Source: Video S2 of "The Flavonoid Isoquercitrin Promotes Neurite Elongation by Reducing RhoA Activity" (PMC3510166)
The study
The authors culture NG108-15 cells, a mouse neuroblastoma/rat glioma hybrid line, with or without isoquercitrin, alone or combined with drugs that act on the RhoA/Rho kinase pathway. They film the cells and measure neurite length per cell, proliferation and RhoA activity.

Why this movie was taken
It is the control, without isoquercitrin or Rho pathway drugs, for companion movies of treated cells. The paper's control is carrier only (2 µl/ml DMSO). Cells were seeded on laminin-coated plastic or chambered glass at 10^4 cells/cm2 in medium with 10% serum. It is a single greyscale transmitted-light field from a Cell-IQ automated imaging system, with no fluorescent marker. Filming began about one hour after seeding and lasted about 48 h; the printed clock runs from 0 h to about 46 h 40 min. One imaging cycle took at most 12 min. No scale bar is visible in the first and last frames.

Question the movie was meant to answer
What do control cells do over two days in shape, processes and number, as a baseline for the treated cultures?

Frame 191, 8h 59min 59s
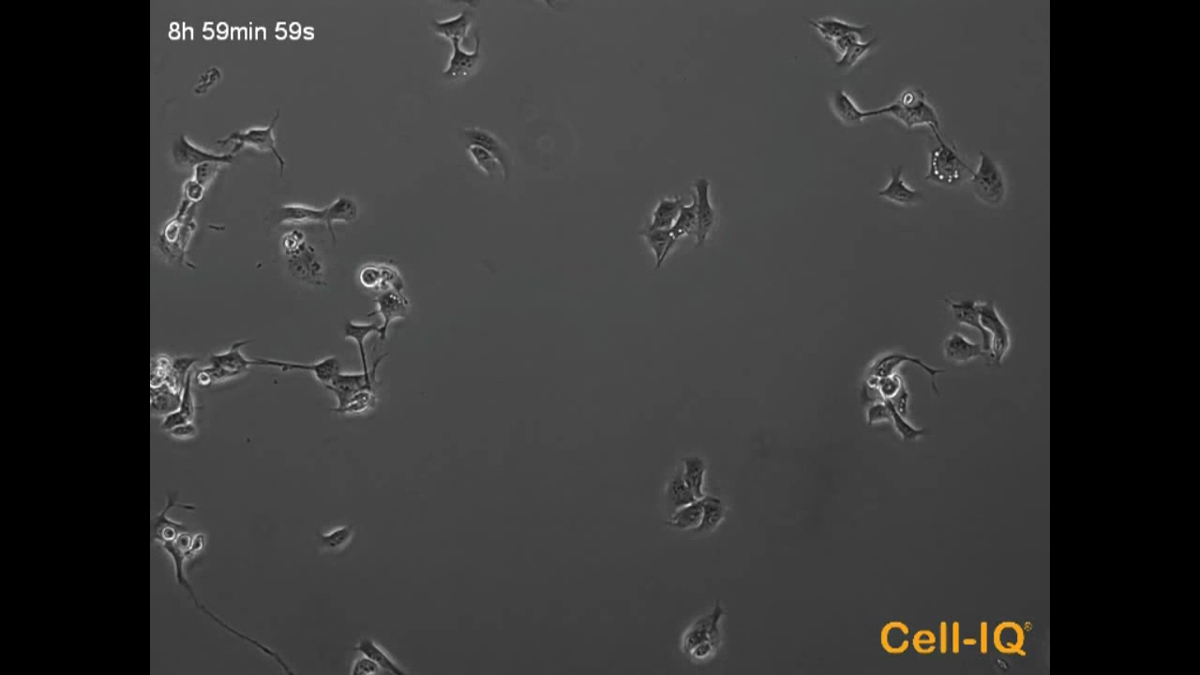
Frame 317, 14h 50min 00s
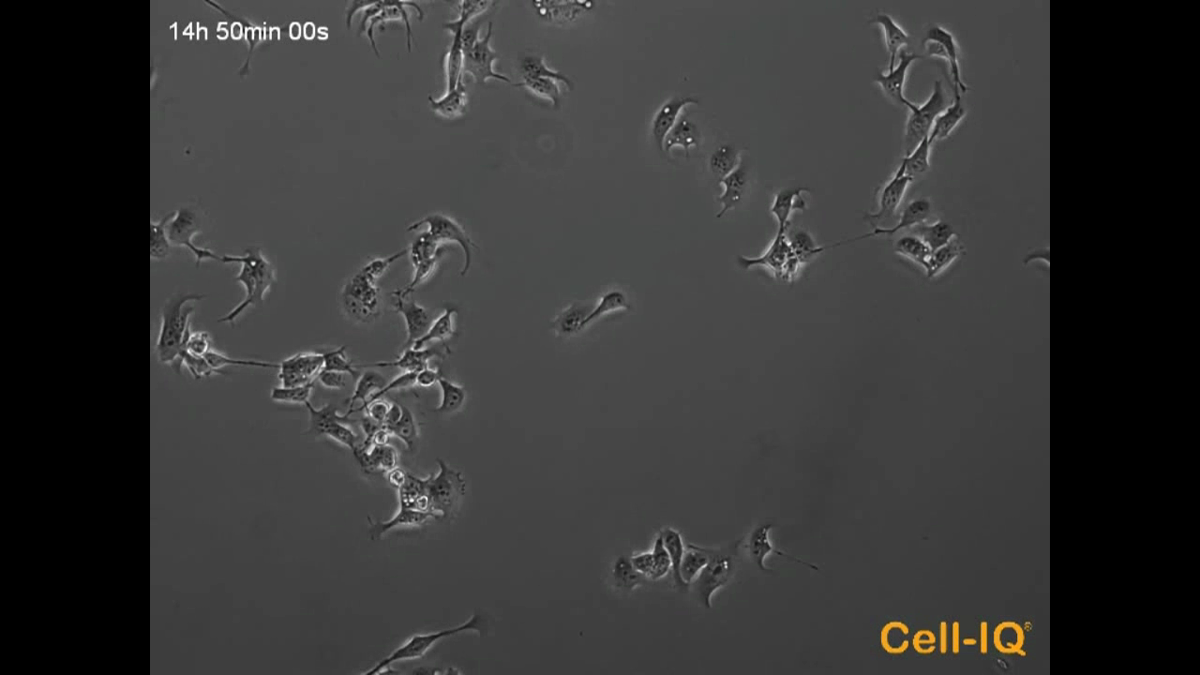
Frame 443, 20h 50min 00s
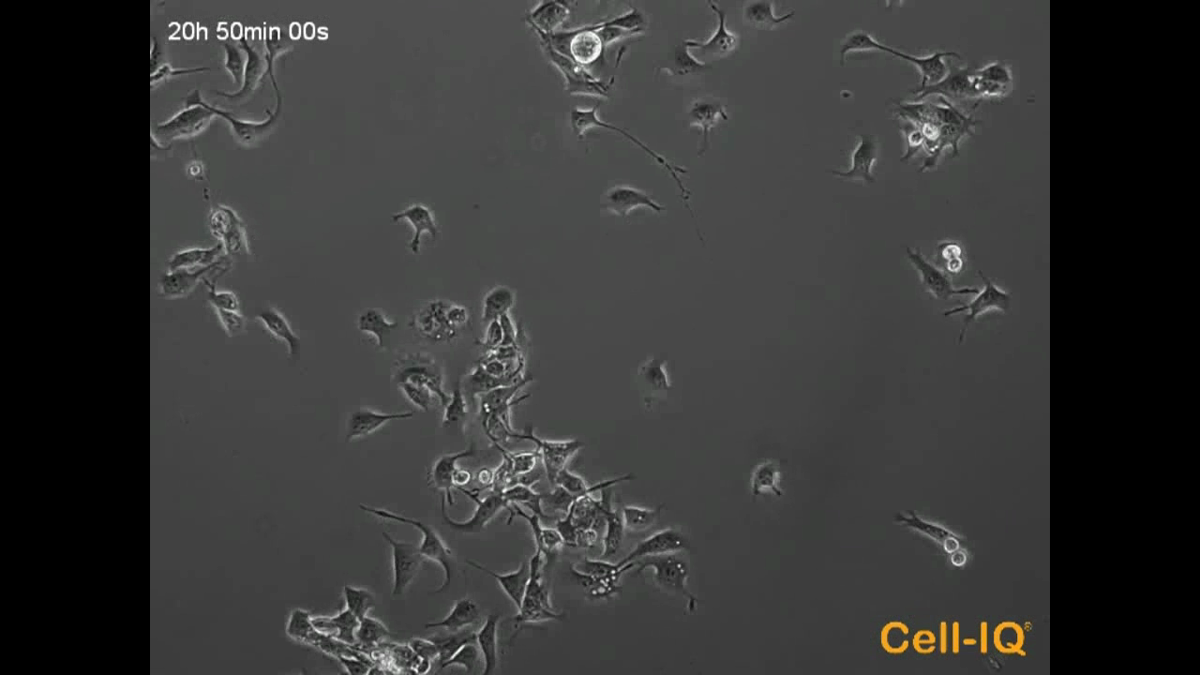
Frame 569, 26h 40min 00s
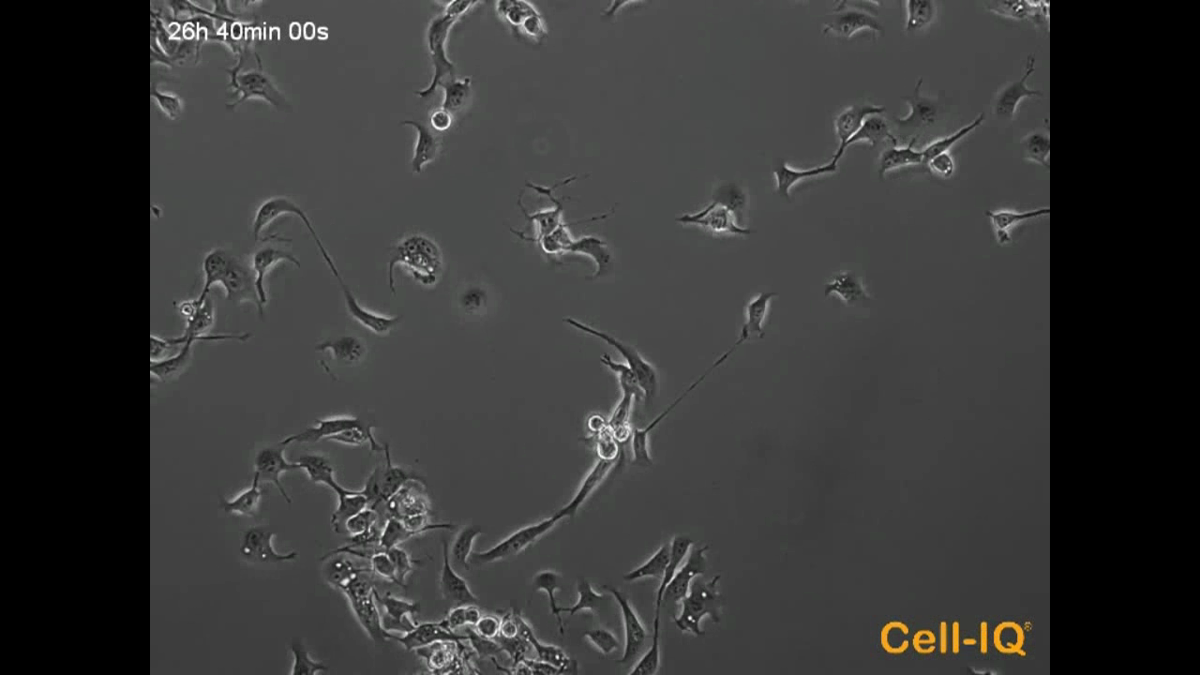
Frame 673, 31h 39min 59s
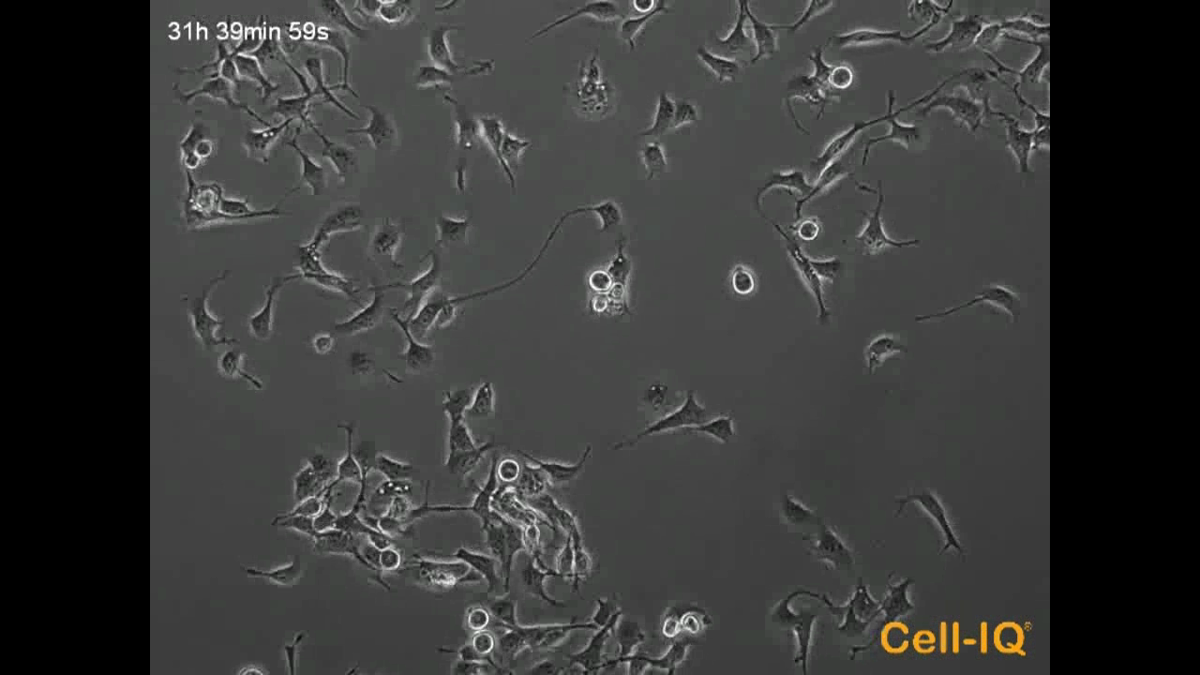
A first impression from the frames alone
An oversized vacuolated cell may round for hours, fail to cleave and respread as one giant cell. Seen: a large cell packed with refractile vesicles sits at the upper edge by about 16-17 h. An unusually large sphere occupies the same area from about 18 h 20 min to at least 21 h 30 min. At 22 h 50 min and probably 24 h, a very broad, flat, granular cell lies close by, and no pair of large daughters is evident. Other spheres in this movie become pairs in well under an hour. Known: polyploid cells can be delayed in mitosis and exit without cleaving (slippage), and hybrid lines vary in chromosome content. Inference: this could be slippage or failed cytokinesis followed by respreading, which would give a way that giant cells arise and persist in this line. The notes left the sphere's fate open because it neared the edge. Identity between 21 h 30 min and 22 h 50 min is not proven, and slow re-adhesion of a huge cell also fits.

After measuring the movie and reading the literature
Giant cell divides in two after slow mitosis
One unusually large, vacuole-filled cell stayed rounded for about three and a half hours and then, contrary to the first reading, split into two very large daughter cells that both flattened out.

Limits first. One giant cell was tracked (1 of 1), there is no DNA marker, and size against mitotic duration was not tested over a full sample. Cause is therefore open; fate is not.

The question was whether a giant neuroblastoma-glioma hybrid cell rounded, failed to divide and spread again as one. Stepping through the roughly 10-minute images shows that it divided.

The flat cell, ringed by refractile vesicles, enters at the upper edge near frame 299 and is flat to 17:59. At 18:09 it is a sphere still carrying vesicles, so the identity is settled. The sphere is visible at 22 of 22 time points to 21:40. Its ring diameter is about 28 px, against a median of 18 px for 40 sampled round cells, nearly four times the volume. A plate-like band appears around 19:20 and 20:00-20:20, but not clearly afterwards; metaphase is inference.

At 21:40 the sphere touches the edge and shows a notch. At 21:50 there are two smaller spheres; at 22:00 they sit side by side; at 22:10 they flatten; by 22:20-22:50 they are two broad thin cells, followed separately to about frame 531. Daughter diameters of 20-24 px give summed volumes of 0.73-1.11 of the parent, imprecise because some rings are cropped. At 22:50 the two abut and can pass for one giant in a still. The first reader's own refuting condition, two large daughters, is met. The edge and one 10-minute gap keep this short of certainty.

The delay survives: about 3.5 h rounded. In a random montage of 16 tracks, the roughly half that could be followed through division were round for about 20-70 min, read by eye and not blind. Two fairly large cells in the Y-27632 movie took 2-2.5 h and split in two; they were selected and drug-treated. Against a size rule, the automatic tracker lists several smaller spheres with long tracks, not inspected, and a second giant sphere in the control has an unclear fate.

The source paper does not discuss this in the passages searched or in Fig. 3 and Fig. S3; its other figures were not opened. Untreated mixed-ploidy sarcoma cells can spend up to 432 min in mitosis, with tetraploid clones no slower; HAP1 tetraploids are not slower either, and tetraploid cells often divide in two. High ploidy is plausible but unproven. The slippage reading should be dropped; what is left is one slow, ordinary division of a giant cell.

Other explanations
1. Slippage or failed cytokinesis with respreading as one giant (first reader). For: long rounding; one broad granular area at 22:50 because the daughters touch. Against: two spheres at 465-473 and two flat cells to about frame 531. Probability 0.03.
2. The second sphere is an unrelated neighbour from above the edge. For: edge position, 10-min gap, imprecise volume sum. Against: the sphere shrinks from about 28 to 20-24 px as the second appears, both have granules, both flatten together. Probability 0.03-0.04.
3. Early division followed by re-fusion of daughters. For: they abut at 475-491. Against: separate at 503-515. Probability 0.02.
4. Slow re-adhesion or dying-cell rounding. Against: band, cleavage, living daughters. Probability below 0.02.
5. Small adjacent spheres at 417-421 as products of the giant. Against: they look like an ordinary dividing neighbour, and the giant is full-sized at 429. Unlikely.

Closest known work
Nearest opened: PMC5369993: untreated sarcoma lines of mixed ploidy, mitosis 24-432 min (mean 93) and 16-368 min (mean 70). Same: rare mitoses of hours in a heterogeneous transformed line. Differs: other lines, and sorted diploid and tetraploid clones had similar mitotic duration, which counts against a simple ploidy explanation. PMC10257419 (opened): cites slower mitosis in tetraploid RPE1, but its own untreated HAP1 diploids and tetraploids took 34 and 30 min, also against. PMC3208627 (opened): tetraploid cells dividing in bipolar or multipolar fashion; cytochalasin-induced and chromatin-labelled. PMC4683324 (opened): NG108-15 time-lapse, mentions rounding before division, no giant-cell passage found. PMC9957731 and PMC5177773: search abstracts only. Left as new: only one example in NG108-15, which no paper found in three searches of this kind reports.

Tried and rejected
First sphere detector gave no output; a lighter one missed most frames of the giant and merged neighbours. Fixed-threshold diameters merged touching cells, replaced by ring fits. Automatic track lengths break when cells touch and were not used as mitotic times; they include long tracks of smaller spheres, which count against size alone setting duration: control frames 669-729 (17 time points, 25 px), Video S4 963-1017 (20, 22.5 px), Video S5 221-299 (24, 19 px) and 745-1033 (84, 22 px, nearly fixed in place). None was inspected, so they may be dead cells, debris or linking errors. A second large sphere in the control (about frames 843-867) is followed by a pair at 873-881 in a crowd; identity unclear, not counted. Daughter area at 491 merged objects and was not used. A karyotype search found nothing relevant. Missing and not run, budget spent: size against duration over all divisions, blind scoring, inspection of Videos S3 and S5.

